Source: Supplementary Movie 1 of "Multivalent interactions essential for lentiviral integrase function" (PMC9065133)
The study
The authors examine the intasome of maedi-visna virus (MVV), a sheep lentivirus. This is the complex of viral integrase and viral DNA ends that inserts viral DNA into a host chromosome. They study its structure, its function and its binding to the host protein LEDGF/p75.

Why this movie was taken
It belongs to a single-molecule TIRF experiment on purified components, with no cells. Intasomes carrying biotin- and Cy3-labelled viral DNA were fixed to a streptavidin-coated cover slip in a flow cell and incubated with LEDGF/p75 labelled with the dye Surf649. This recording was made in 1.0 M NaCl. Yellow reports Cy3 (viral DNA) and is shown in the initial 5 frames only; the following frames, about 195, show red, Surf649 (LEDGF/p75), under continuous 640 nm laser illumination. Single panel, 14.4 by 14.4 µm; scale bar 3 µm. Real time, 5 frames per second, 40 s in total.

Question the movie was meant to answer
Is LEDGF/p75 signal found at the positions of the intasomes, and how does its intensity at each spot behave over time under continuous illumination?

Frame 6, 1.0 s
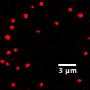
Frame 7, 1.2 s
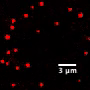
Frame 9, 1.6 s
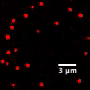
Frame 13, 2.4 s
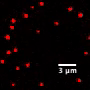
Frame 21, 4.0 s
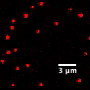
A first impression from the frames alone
The last LEDGF/p75 dyes go dark almost together at some sites, which may mean coupled loss and not independent bleaching. Seen: these sites hold a multi-dye level for several seconds, then lose everything within about 1 to 2.4 s. Bottom-centre is full until about 6 s and dark at 7.2 s. Left-edge is full until about 6.8 s and dark at 7.8 s. The right-hand complex below the pair is full until 9.2 s and dark at 10.7 s. The other one is full until about 17.5 s and dark at 20.1 s. The lower member of the upper-left pair stays at full strength for about 15 s, then falls in under 2 s to a weak level. Established: for identical independent dyes, the final one-dye stage should on average outlast the two-dye stage by about twofold. Here it is several times shorter. Inference: several copies may leave together, for example integrase subunits carrying LEDGF/p75 detaching in 1.0 M NaCl, or bleaching of one dye may promote damage to its neighbours. I chose these sites after seeing the movie, other sites show long final plateaus, and display saturation may hide early steps.

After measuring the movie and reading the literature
Quick final darkening fits independent dye bleaching
At 4 of the 5 named spots the last dyes on LEDGF/p75 go dark within about 0.6 to 2.4 seconds of each other, but over 14 multi-dye spots the stage lengths agree with independently bleaching dyes, so coupled loss is not shown, although weak coupling at a few spots cannot be excluded.

First, what could not be tested: no integrase label, laser-power series, other salt or closing Cy3 recording is in the movie, so detachment and bleaching cannot be told apart directly, and one small field gives low power.

The reader saw spots hold a multi-dye brightness and then lose everything in one or two seconds, and proposed that LEDGF/p75 copies leave together or that one bleached dye harms its neighbours.

The timing is real at 4 of 5 named sites: final stages of 1.0 s (bottom-centre), 0.6 s (left-edge), 1.2 s (right lower) and 2.4 s (left lower), after much longer stages. None of the four went from full to dark in one frame. The fifth keeps a dim level for 8.8 s. Left-edge has almost no Cy3 and is not boxed in Fig. 4b, so three of the confirmed sites are intasomes.

Spot peaks are clipped even at one-dye sites, so losses above two dyes hardly show.

If dyes bleach independently, the last stage should last twice as long as the one before on average, with wide scatter. Over 14 multi-level sites the means are 10.89 and 5.69 s, ratio 1.91; for 13 boxed sites 2.06. A statistic that needs no common bleaching rate does not depart from independence (KS p 0.22; boxed 0.49). Final stages of 2.4 s or less number 5 of 18, against 3.5 expected. Boxed-site ratios stayed 1.55-2.71 over 18 detector settings.

Three measurements lean the other way. Very short final stages after long ones occur at 5 of 14 sites (p 0.006 uncorrected, 0.04 corrected for cut-off; boxed 4 of 13, 0.14 corrected). Four or more such sites appear in only 3.5% of independent simulated fields. And 3 of 14 sites fall from a top level directly to about one dye, against 1.0 expected (P = 0.07), though two of the three spread over several frames. All were examined after seeing the data. With 30% of sites coupled the simulated ratio range still includes 1.91, so weak coupling is not excluded.

The best reading (inferred, about 75%) is independent bleaching seen selectively, with dim and blinking states. Joint departure of protein has no direct support. Proximity-dependent bleaching is possible at a minority; close cyanine dyes are reported to bleach early (PMC13197066).

The paper counts steps (mean 2.39 at 1 M, N = 516) and shows a 1 M trace with a long last stage but a large first drop. Stage durations are not analysed in the passages read, and unstable profiles were excluded.

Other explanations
1. Proximity photochemistry at a minority of sites: about 15%. For: the short-stage excess (5 of 14) and multi-level drops (3 of 14), both borderline; close cyanine dyes are reported to bleach early (PMC13197066). Against: field ratio near 2. With 30% of sites coupled only 32% of simulated fields gave four or more short sites.
2. LEDGF/p75 copies or integrase subunits leaving together in 1 M NaCl: about 5%. For: salt lowers occupancy (mean steps 6.41, 3.78, 2.39 at 0.2, 0.5, 1 M). Against: intermediates at 4 of 4 sites; one of the four (left-edge) has almost no Cy3. Needed tests that cannot be run: labelled integrase, laser-power series, other salts, and closing Cy3 frames (recorded per Methods, absent from the movie). Detachment is therefore untested, not disproved.
3. Dim or blinking dye states (contributory): sub-one-dye last levels at right lower and upper-left lower; reversible dark or dim episodes at (69,9) and (7,37).
4. Display saturation (contributory): exaggerates the plateau; does not create the one-to-two-dye timing.
5. Denoising and rolling-ball subtraction by the authors: may reshape levels or ramps; unlikely to make second-long stages (inference). Raw data were not available.

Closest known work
Nearest opened: PMC13197066 (opened by keyword), a Cy5 energy-transfer model for dSTORM; states that fluorophores in close proximity displayed early photobleaching. Same: coupling between close red cyanine dyes. Differs: dSTORM buffer, defined spacing, no LEDGF or intasome.
PMC9065133 (opened): same movie; counts bleaching steps, no independence test found.
PMC9302895 (opened by keyword): says step analyses are limited to one-at-a-time inactivation. Same: the counting assumption. Differs: no coupled loss reported in the passages read.
PMC7910429 (opened by keyword): singlet annihilation between ATTO647N dyes about 3-6 nm apart. Same: nearby dyes interact. Differs: picosecond photon statistics, not bleaching times.
PMC10875188: not opened, search abstract only. PMC4230622: tried, not in the open collection.
Left as new: nothing established; only an untested minority-coupling possibility at MVV intasomes.

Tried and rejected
Luma in place of chroma-subsampled red: revealed clipping at one-dye sites. Clipped-Gaussian model: gave no absolute dye number. Identical consecutive frames: none. Detector settings: 2-5 sites with u < 0.09. Stage pairs for the main test were merged by hand from the fits and omit (56,23), (7,63) and the cropped right-edge spot; adding (56,23) gives ratio 1.80, KS p = 0.28; splitting left-edge as fitted leaves 4 of 15 with u < 0.09. Removing the three sites with the longest or blinking final stages and 41,3 style changes was tried: a 10-site subset, chosen only as a stress test, gave ratio 1.48, KS p = 0.23. Positive control: simulated 30% and 50% coupling moved the ratio from 1.75 to 1.27 and 0.90. Simulations assume dye-number fractions, an 11 s bleaching time and empirical levels.

